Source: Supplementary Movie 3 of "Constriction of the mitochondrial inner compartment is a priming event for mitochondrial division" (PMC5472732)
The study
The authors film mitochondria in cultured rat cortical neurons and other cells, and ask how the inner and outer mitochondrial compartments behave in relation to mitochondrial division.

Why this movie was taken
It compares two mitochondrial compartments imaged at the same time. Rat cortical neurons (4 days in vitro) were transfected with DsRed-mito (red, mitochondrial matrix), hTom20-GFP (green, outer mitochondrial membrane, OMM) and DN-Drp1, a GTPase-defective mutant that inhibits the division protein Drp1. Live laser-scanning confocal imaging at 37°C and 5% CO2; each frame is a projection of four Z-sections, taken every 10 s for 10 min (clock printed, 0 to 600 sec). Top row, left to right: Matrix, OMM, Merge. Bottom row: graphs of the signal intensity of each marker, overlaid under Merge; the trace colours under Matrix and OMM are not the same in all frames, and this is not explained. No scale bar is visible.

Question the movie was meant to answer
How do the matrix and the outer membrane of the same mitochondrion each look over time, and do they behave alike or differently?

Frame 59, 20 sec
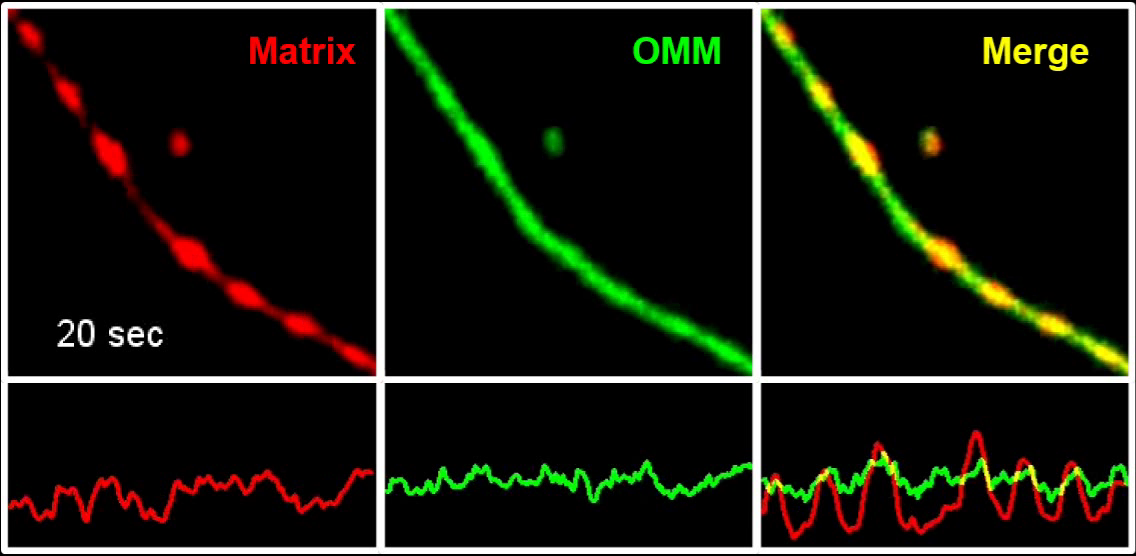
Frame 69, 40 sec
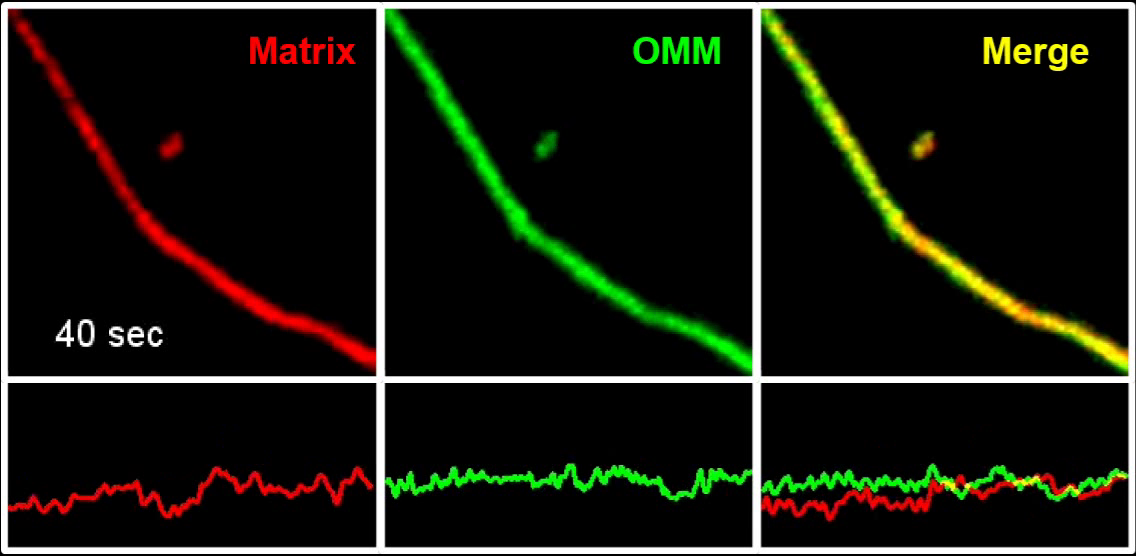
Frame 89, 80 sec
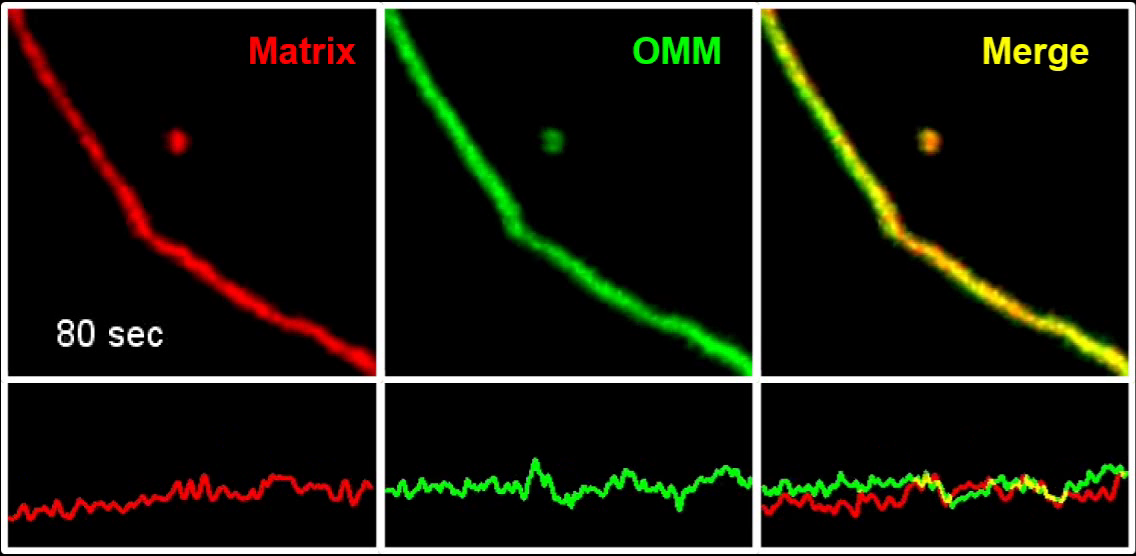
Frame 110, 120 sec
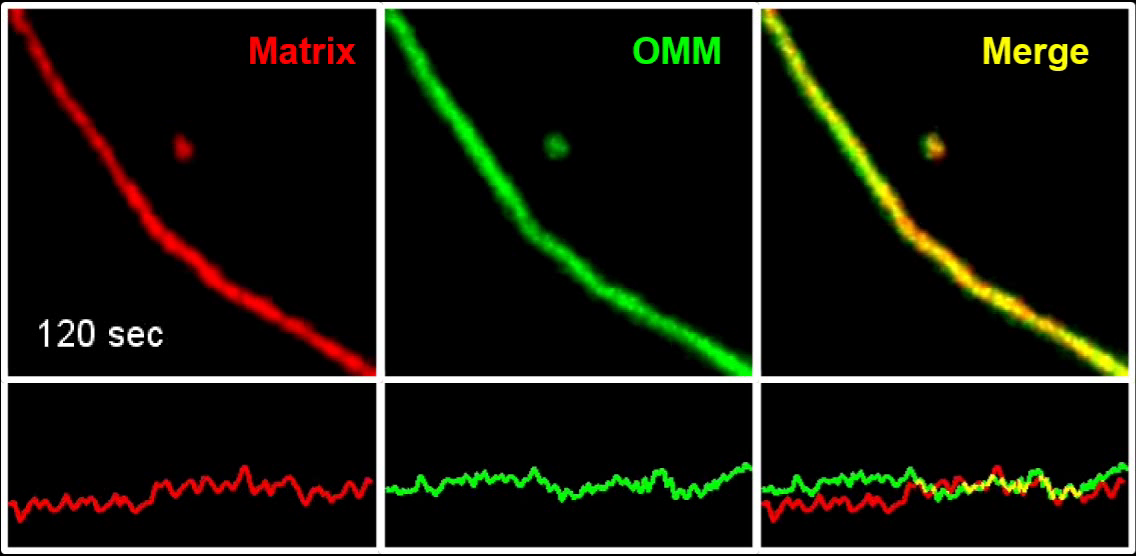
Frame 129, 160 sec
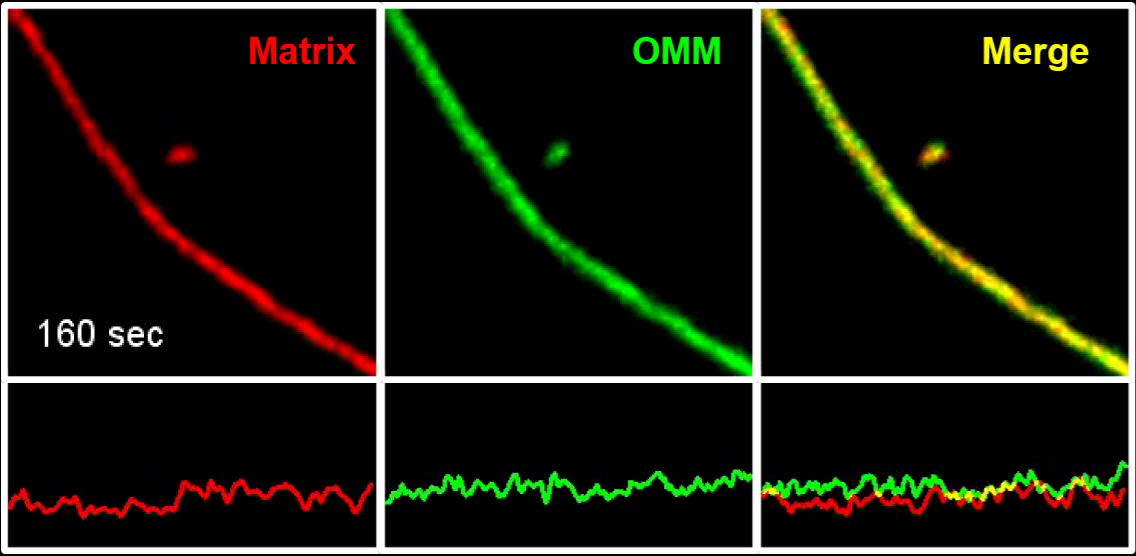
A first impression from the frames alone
The outer membrane barely responds to the first matrix beading but beads along in the second and third. Seen: at 20 sec DsRed-mito forms seven tall beads while hTom20-GFP rises only modestly. At 540 and 600 sec hTom20-GFP has clear crests at the beads and narrows between most of them, although the matrix peaks are no taller than at 20 sec. Known: the inner compartment can constrict without the outer membrane, so the new point is that the same tubule does it both ways. Inference: coupling between the membranes or tension of the whole tubule changed over about 500 sec, or there are two kinds of event. A simpler alternative is that each time point catches a different stage and the outer membrane follows with a lag. If the two channels or the z-sections were scanned one after another, such a lag could also be an acquisition effect.

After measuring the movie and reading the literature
Outer membrane sometimes follows inner mitochondrial beading
The inside of one long mitochondrion pinched into beads three times, and its outer membrane stayed nearly smooth the first time but beaded along the other two times; the paper already shows this contrast in a figure.

What is missing comes first. The movie cannot say why the outer membrane behaved differently. It has one tubule and three events, each essentially a single 10 s image, and the other three movies carry no outer-membrane marker.

What is seen is solid. The inner compartment beads at 20, 540 and 600 s with similar strength: matrix crests are 1.84, 1.69 and 1.77 times the off-phase level. The outer membrane beads clearly in two of the three. Its crests are 1.30 times off-phase at 20 s, then 1.52 and 1.64, and per bead it carries about 0.26 of the matrix amplitude in the first event and 0.53-0.57 later, with a narrow gap between the groups. The first event's outer-membrane unevenness is matched by 3 of 58 off-phase images; the later two by none.

Some measurements narrow the claim. The small outer-membrane rise at 20 s could be red light leaking into the green channel: removing 20-25% of the red brings it to the off-phase level, while the later events remain. Outer-membrane width between beads hardly shrinks, so 'narrows' is not clearly shown. The slope of outer membrane on matrix is as high in 5 of 58 unbeaded images, so it is no marker. Clipping does not explain the difference, and Methods describe synchronised two-channel imaging.

On cause, a fixed order of matrix first and outer membrane second fits two example series, but another begins joint at 80 s, is matrix-only at 90 s and joint again at 100 s, and the control neuron goes back to matrix-only. These are the authors' arrowheads in chosen examples. A slow change of coupling over minutes gets no support from the off-phase images, which show no trend. A part that the outer membrane joins or leaves within about 10 s is the best fit, inferred rather than shown.

The finding is in the source paper. Figure 4c,d shows this tubule with matrix-only beading at 20 s and 'synchronized bulging' in the next event, with intensity plots and two schematics; the text says joint constriction occurs 'in some cases'. The movie adds one caution: the panels labelled 40 and 50 s look like the movie's 540 and 550 s (by eye). Read from the figure, the two behaviours are 20 s apart; in the movie they are 520 s apart. I score it low.

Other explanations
1. Fixed sequence, matrix first then OMM, sampled at different stages. For: Fig. 4a and Supp. Fig. 8b start matrix-only; matrix CV is already raised at 10 s (0.269, highest of 58 off images) with OMM 0.118. Against: Supp. Fig. 8c begins joint at 80 s and is matrix-only at 90 s, in weaker matrix beading; Fig. 4a returns to matrix-only at 40 s; in the movie no joint image follows 20 s (flat at 30 s). A looser version (OMM follows only near peak swelling) survives, but 20 s has the tallest matrix crests. About 25%. 2. Slow change of coupling or tension over 500 s. For: both late events agree; the tubule bends at 460-500 s. Against: off-phase OMM CV and slope show no trend with time (Spearman 0.15, p=0.27; 0.09, p=0.49); length in the crop is 485, 487, 488 px at the events; n=3. About 20%. 3. Two separate kinds of event: about 10%, no test possible. 4. Channel acquisition lag: Methods say mixed lasers with a splitter for synchronised imaging; under 5%. 5. Saturation, bleed-through, focus: tests above leave the late OMM beading standing; about 5%. 6. Light damage may trigger beading in general (PMC11853634) but gives no reason for the OMM difference.

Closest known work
PMC5472732 (source paper, opened): same tubule and same contrast, plotted; left as new only a number per event and the time-label mismatch. Outside it, nearest is PMC9410301 (opened, passages): Aspergillus with matrix and Tom20-GFP labels; H2O2 constrictions give globular bodies joined by thin outer-membrane filaments, and OMM remodelling is separable from constriction; differs in organism, trigger, and no event-to-event comparison. PMC13627768 (opened, passages): pearling review, OMM-IMM coupling unquantified. PMC11853634 (opened, passages): light-induced reversible pearl-necklace; inner membrane does not divide separately.

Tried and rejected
OMM saturation at 20 s (clip simulation). Constant bleed-through as cause of late OMM beading (subtraction; it can explain the small 20 s rise). Weaker matrix beading at 20 s. Slow drift in off-phase OMM signal or slope (no trend). OMM/matrix slope as a marker of joint events (5 of 58 off images as high). Sequential scanning. OMM neck narrowing (not clear). Neighbouring dot: its red roughly halved and green rose over 10 min, while tubule red/green stayed 0.77-0.92; unexplained, no step at the events. The 40 s = 540 s match is by eye; figure files were not available to scripts. Seven literature searches.

